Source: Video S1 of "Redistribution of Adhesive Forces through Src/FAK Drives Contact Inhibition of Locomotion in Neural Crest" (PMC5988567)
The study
The authors culture cranial neural crest cells from Xenopus laevis embryos on fibronectin, film pairs that collide, and ask what part adhesions and mechanical forces play in how the cells behave after contact.

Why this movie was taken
It compares touching cell pairs under three conditions, in columns: no ablation; laser ablation at the cell-cell adhesions (CCA); laser ablation at the cell-matrix adhesions (CMA) near the contact. Rows, top to bottom: green marker alone (grey), membrane RFP alone (grey), merge. Membrane RFP (red) outlines the cells. Green is p120-catenin-GFP, marking cell-cell adhesions, in the first two columns, and GFP-FAK, marking cell-matrix adhesions, in the third. The 405 nm laser was applied for 30 s from time 0 over 50 µm². Frames are 30 s apart; the printed clock (min:s) runs from -00:30 to 03:00. The sequence plays twice; a cyan box marks the ablated area on the second pass. 60× lens; no scale bar seen in the supplied frames.

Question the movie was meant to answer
Does ablating either kind of adhesion change the cell-cell contact or the behaviour of the pair, compared with no ablation?

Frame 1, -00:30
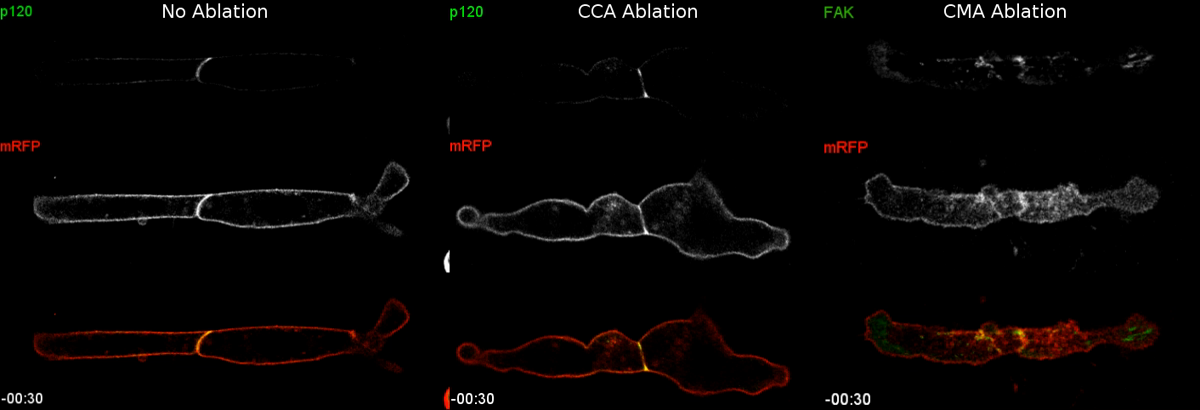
Two migrating neural crest cells have met in each column and now hold each other through a cell-cell junction while gripping fibronectin underneath. In contact inhibition of locomotion, as known from other work, colliding crest cells form a transient N-cadherin junction, repolarise away from each other and separate as traction on the matrix pulls the junction apart (PMC4552721). Actomyosin links the two adhesion systems, so force can pass between substrate and junction. The lasers will ask which adhesions hold the pair in its present state.

Before ablation, all three pairs are joined. p120-catenin, which binds the cadherin tail, is concentrated at the shared interface in the first two pairs and faint on free membrane, as expected of an assembled cadherin junction. That interface bows into one partner in the unablated pair, but is short and nearly straight in the CCA pair. In the third pair the two cells grip the matrix differently: one has strong FAK clusters beside the contact and only diffuse FAK at its outer end, while the other has weaker, patchy FAK beside the contact and sharp FAK streaks at its outer end. The pairs are stretched along one axis, with membrane extensions at some outer ends, probably because the cells are already pulling apart and loading the junction. Shape alone cannot prove tension; recoil after cutting would be better evidence.

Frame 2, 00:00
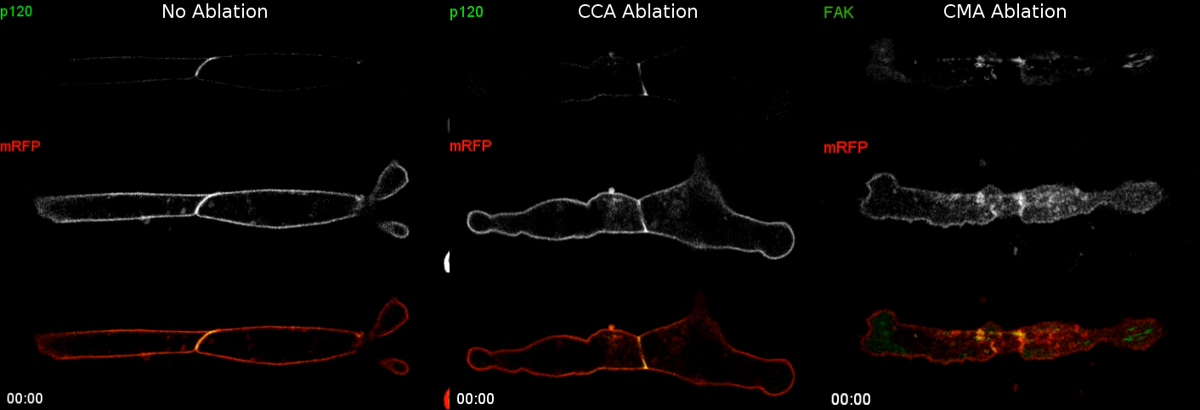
All three pairs are still joined as the laser period begins, and the cells are remodelling mainly their free edges. In the CCA pair, p120-catenin remains a continuous band along a nearly straight junction, with no gap or recoil, so the frame gives no evidence yet that the adhesion has been cut.

One partner in that pair has swollen at its outer end into a smooth, rounded bulge and extended a tapering side protrusion, while the other has formed a small spherical bud on its free membrane. The rounded forms are probably blebs, made when cortical actomyosin pressure pushes out weakly supported membrane; the tapered one looks more like an actin-driven protrusion. The unablated pair also reshapes its outer protrusions, so such changes within 30 s need no laser damage.

In the CMA pair, FAK persists on both sides of the contact, as strong clusters in one cell and as weaker, patchy signal in the other, whose sharp streaks also remain at its outer end. Matrix adhesions beside the junction are therefore still in place, and these frames are best treated as a baseline for any later recoil.

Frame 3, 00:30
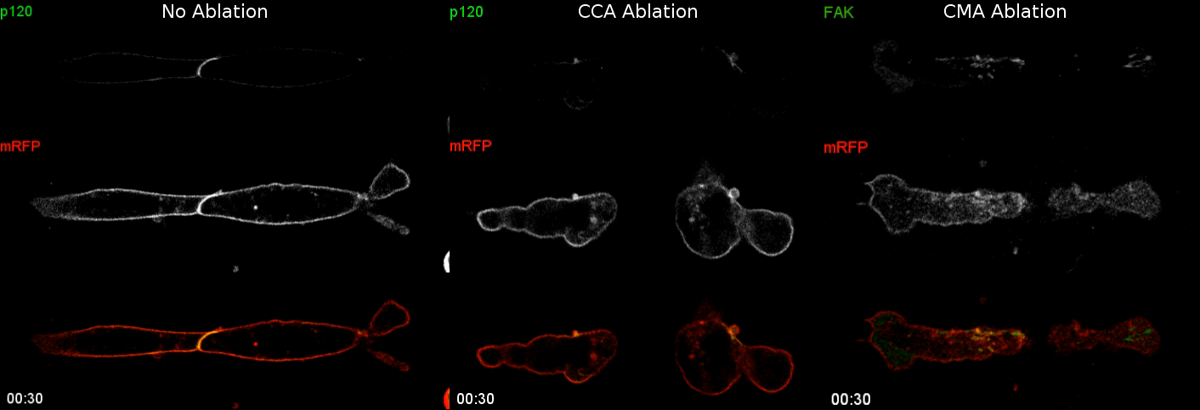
The CCA pair has come apart within the 30 s laser period, while the unablated pair still holds its curved p120-catenin junction. In the CCA pair, the continuous p120-catenin band is gone and both partners have recoiled, leaving a gap about twice as wide as the targeted area, so this is real separation and not just bleached membrane. Their outer ends moved little while their former contact sides drew back, so each cell shortened; one rounded up strongly around a narrow neck. This suggests that the junction had been resisting actomyosin pull against the outer matrix anchors. Rounding and blebbing could also reflect laser injury to the cortex. p120-catenin now sits on a small bud of one cell and on membrane beside the other cell's neck, well away from the former contact, perhaps as cadherin complexes carried along by the retracting surface.

The CMA pair shows no such recoil. Membrane RFP and FAK both vanish from a strip of one cell beside the contact, but that cell's outer end, the junctional edge of its partner and the partner's outer end all stay in place. The strip is therefore probably bleached membrane of a cell still in position; in a companion FAK-inhibited pair from this study, bright field shows the cell body unbroken while the lasered strip goes dark. Its matrix adhesions may have been cut, but lost adhesion and bleached GFP look alike here.

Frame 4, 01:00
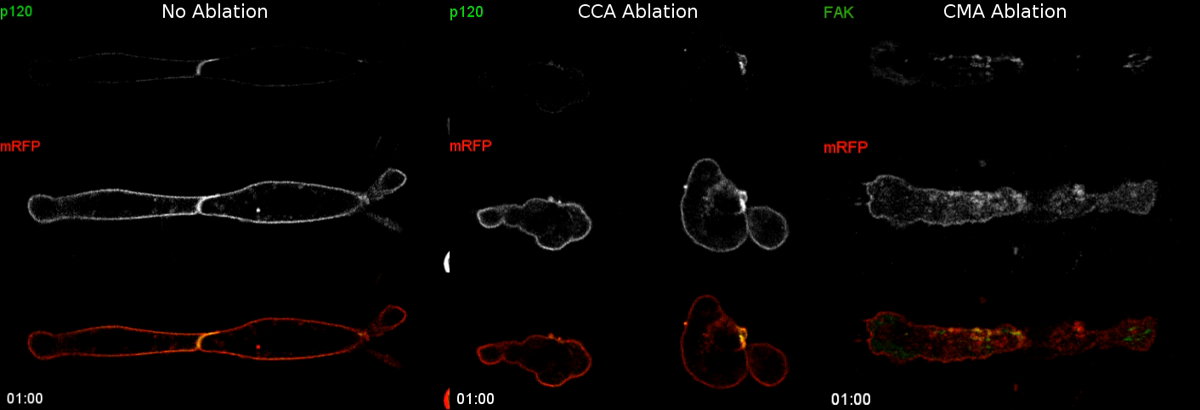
The CCA pair keeps drawing apart, but more slowly than during the laser period, as expected when stored tension is released first and the cell bodies then relax and contract. The smaller partner's former contact side retreats further while its outer tip stays put, so it is still anchored there. The rounded partner barely retreats but pushes out a large, smooth bulge with a clear interior, probably a bleb where membrane has detached from the actomyosin cortex. A bright p120-catenin patch has built up near that cell's neck, away from the former contact. It is as rich in p120-catenin relative to membrane as the junction was, so folded membrane alone does not explain it: it probably holds clustered cadherin complexes, either junction remnants swept here or a place where the cell's own lobes touch. It is not a junction with the partner.

In the CMA pair, dim membrane signal is returning within the dark strip, from about 13% to 20% of its level before the laser, filling in from both sides. This fits bleached membrane recovering by lateral diffusion in a cell that never left, though re-spreading is hard to exclude. FAK beside the contact has not returned in that cell.

The unablated pair keeps its p120-catenin junction while one outer end rounds up, so reshaping of free ends alone does not break contact.

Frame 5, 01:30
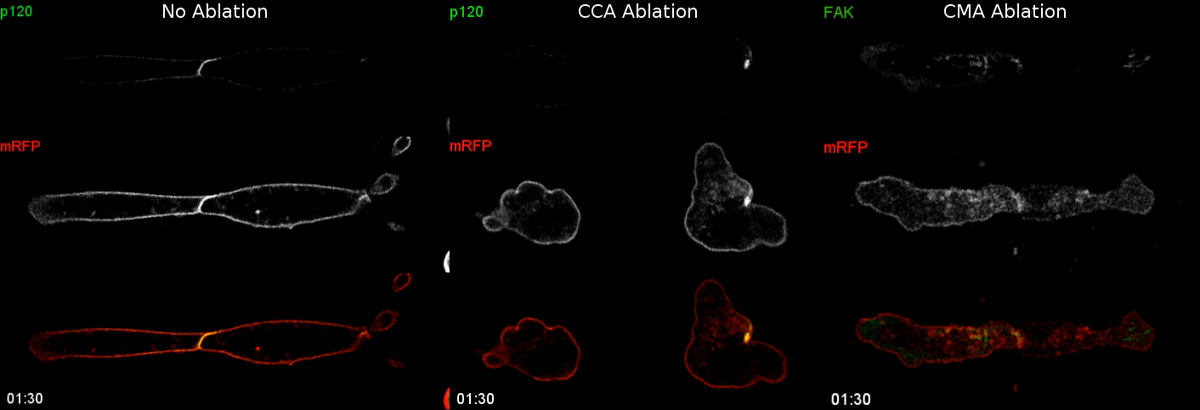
The CCA pair is still separating at a slow pace, mostly by rounding up. The smaller partner draws in its former contact side and, slightly, its anchored outer tip, so its outer grip is probably weakening. In the other partner the narrow neck has opened and the outer lobe it had pinched off now merges broadly with the body, as if cytoplasm flowed through while the cortex relaxed, while the smooth bulge raised earlier on its flank grows longer. Its p120-catenin patch compacts to a spot in the remaining cleft and stays about as p120-rich as the lost junction, supporting clustered cadherin complexes over simple folded membrane. Neither cell reaches back toward the other.

The CMA pair now shows membrane filling the dark strip, at about a quarter of its level before the laser, and a bright seam where the cells meet. The seam has hardly moved since before the laser, which fits diffusion of membrane RFP into bleached membrane better than retraction and re-spreading. The dimmer partner still shows FAK only at its far end, where it too is fading, so loss of its contact-side adhesions cannot be told from a shortage of unbleached GFP-FAK.

The unablated junction holds while its outer ends reshape.

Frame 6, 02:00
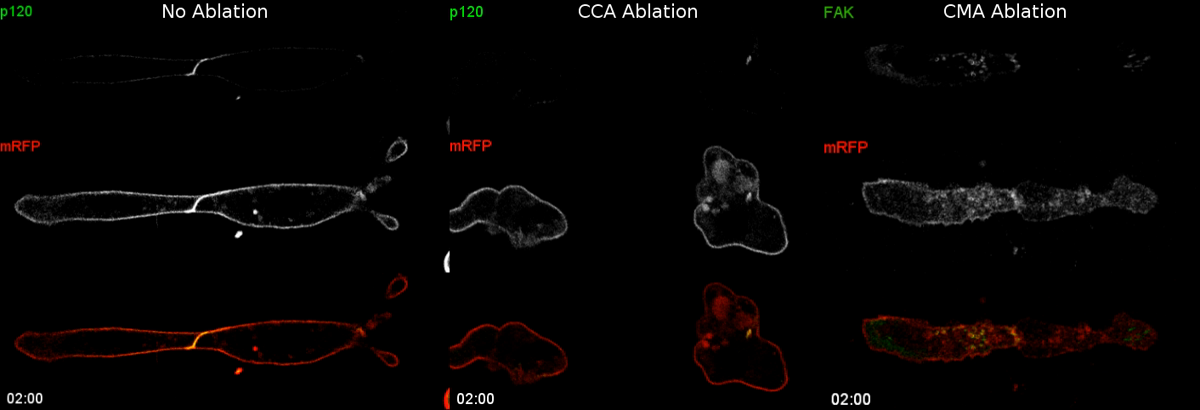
The CCA pair draws further apart, and one cell now extends away from its former partner. The smaller partner, which had been rounding up, pushes a broad, smooth lobe out beyond the view on its outer side, while its old contact side draws back further. Its outward re-extension shows that the shortening I took for a failing outer grip was brief. The smooth, lobed outline suggests pressure-driven blebbing, while the textured fringe along one flank could be actin-based ruffling. This could be the start of repolarisation, though one frame cannot establish sustained migration. The other partner stays rounded, reshapes its lobes and also withdraws slightly from the gap. Its p120-catenin spot shrinks but stays p120-rich, while equally bright membrane clumps elsewhere in the same cell carry almost none, so the spot is a specific cluster that is being lost.

The unablated pair keeps its p120-catenin junction, now more oblique, as one cell lengthens at its outer tip, so outward protrusion alone has not broken it.

The CMA pair stays in contact, with no clear FAK clusters reassembled on the dimmer cell's contact side.

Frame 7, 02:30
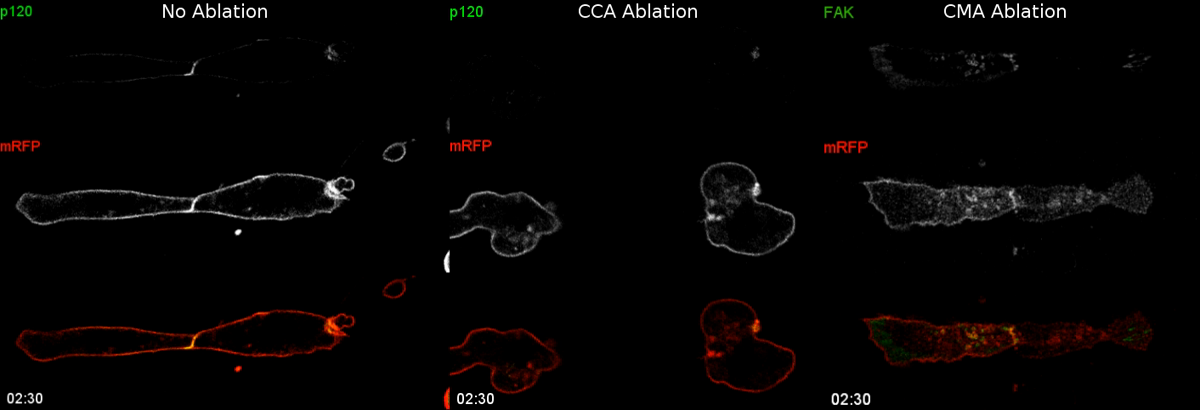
The unablated pair keeps its p120-catenin junction while one partner pulls in its forked outer protrusions and the junction itself shrinks. Its p120-catenin band is now roughly half as long as at 00:00 and the neighbouring cell has narrowed beside it, but p120-catenin stays about as dense along what remains. The contact is therefore getting smaller without coming apart, as might happen if the cells pull on it or as its edges disassemble. Dense, crumpled membrane and small, smooth blebs sit at the retracting outer end, as expected if actomyosin contraction gathers membrane faster than it can be taken up. A faint thread points toward a membrane loop left outside, probably a retraction fibre. Some p120-catenin appears in the crumpled membrane, but far less per membrane than at the junction.

In the CCA pair, the gap widens modestly. The smaller partner's contact side draws back, with a small frayed fringe at its tip, and a rounded bleb replaces its textured flank, weakening my ruffling interpretation there. The other partner compacts into two lobes and shifts slightly away, but still shows no clear leading edge. Its p120-catenin patch is weaker.

The CMA pair remains joined at its membrane seam. FAK persists at both far ends, without clear reassembly on the dimmer cell's contact side.

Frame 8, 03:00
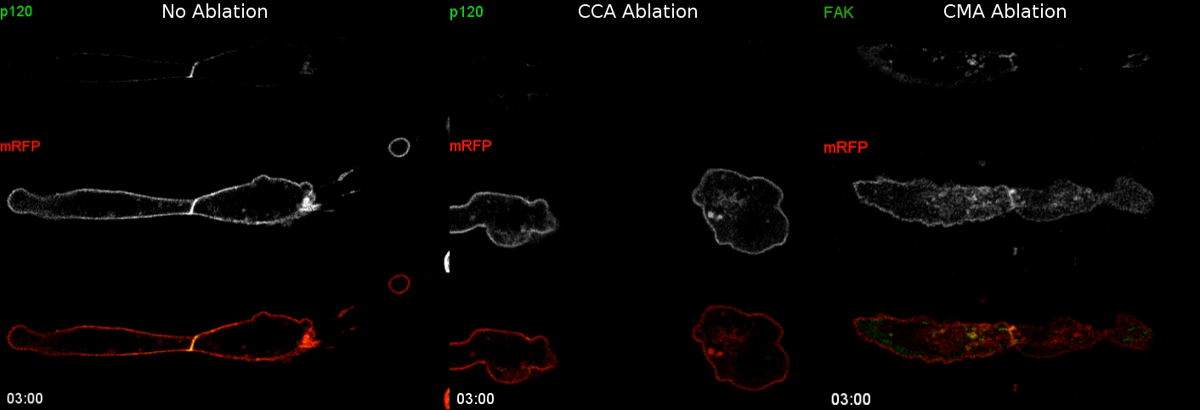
In the unablated pair, one partner's outer end is losing its grip on the substrate while the shortened p120-catenin junction holds. That end draws in quickly, leaving streaks of membrane beyond it that are probably retraction fibres or torn remnants still stuck to fibronectin. A smooth bulge rises on its flank and the other partner's tip rounds into a bulb, both consistent with cortical pressure. The junction hardly moves and does not shorten further, so the pair shortens from an end without parting.

The CCA pair has stopped separating: its gap is no wider and slightly narrower, because the larger cell bulges a little toward it, with no rebuilt contact. That cell's lobes merge as its cleft opens out, and its p120-catenin patch is gone, so the cluster has dispersed, been taken in or left the focal plane. The stalled gap favours relaxation after recoil over the active migration I suggested at 02:00.

The CMA pair stays joined, with FAK at both far ends. Since before the laser, far-end FAK has faded to about a third in the dimmer cell but only to about three quarters in its partner, so its persistent lack of contact-side FAK partly reflects bleached GFP. In these single examples, only junction ablation separated the cells within three minutes, supporting a load-bearing junction.

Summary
Paired neural crest cells pull on fibronectin at their outer ends and hold each other through a cadherin junction, so the junction probably carries part of their actomyosin force. At -00:30 all three pairs are joined. The unablated pair keeps its p120-catenin band through 03:00, although the band shortens to about half by 02:30, while its outer ends bleb, retract and leave membrane behind.

In the CCA pair, the band is lost and a gap opens by 00:30, about twice as wide as the targeted area (roughly 12 µm if the 50 µm² box sets the scale). The gap roughly doubles by 02:00, mainly because one cell withdraws, and then nearly stops growing. Fast opening followed by slowing fits release of stored tension. In colliding fly haemocytes, cutting the contact also gives recoil, faster than in free cells (PMC4398973). Both cells round and bleb, so I read relaxation and perhaps laser injury rather than established migration.

In the CMA pair, FAK and membrane signal vanish from a strip of one cell beside the contact by 00:30, but neither cell recoils. Membrane signal fills the strip again by 01:30, to about a quarter of its earlier level, and the pair stays joined through 03:00. The strip was probably bleached membrane, not a gap; a companion FAK-inhibited pair shows an unbroken cell body in bright field under the same kind of dark strip.

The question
The movie answers partly. Ablating the cell-cell adhesion changed the outcome: the CCA pair lost its junction and recoiled by 00:30 and had not rejoined by 03:00, while the unablated pair stayed together. Ablating matrix adhesions removed contact-side FAK signal in one cell (-00:30 versus 00:30) without visible recoil or separation. The junction therefore appears load-bearing, and the local CMA treatment did not part this pair within three minutes. How fully it removed matrix adhesion is uncertain, because bleaching also removes FAK signal.

There is one pair per condition, no off-target laser control, and no cadherin marker in the CMA pair. In another companion movie, a FAK-inhibited pair lasered across its contact darkened there but stayed together, so such laser treatment does not always force cells apart. Later separation, repolarisation and changes in junction force are not tested.

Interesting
1. The unablated junction straightens and shortens, from bowed at -00:30 to short and nearly straight at 03:00, while p120-catenin stays about as dense along it. Its shape had already changed by 02:00, before the outer end's rapid retraction at 02:30, so that retraction is not the whole cause. Tension may have risen, a pressure difference may have fallen, or the junction may have begun to disassemble. Traction microscopy, a tension sensor or junction cuts at different curvatures could separate these.

2. FAK beside the CMA contact does not reassemble in the dimmer cell, although membrane signal partly returns. That cell's far-end FAK also fades to about a third by 03:00, against about three quarters in its partner, so bleaching of its shared GFP-FAK pool probably contributes. Adhesion disassembly is possible but not established; moderate confidence. Interference reflection, or unbleached paxillin in another colour with a low-power bleach control, would test it.

3. A p120-catenin patch appears in one separated CCA cell away from its former partner by 00:30, is brightest at 01:00 to 01:30 and is gone by 03:00. At its brightest, its p120-catenin per membrane matches the lost junction, while other bright membrane in that cell has almost none. It is therefore probably clustered cadherin, either swept junction remnants or self-contact between lobes, rather than folded membrane; moderate confidence. Three-dimensional imaging of tagged cadherin alongside a neutral membrane marker would distinguish them.

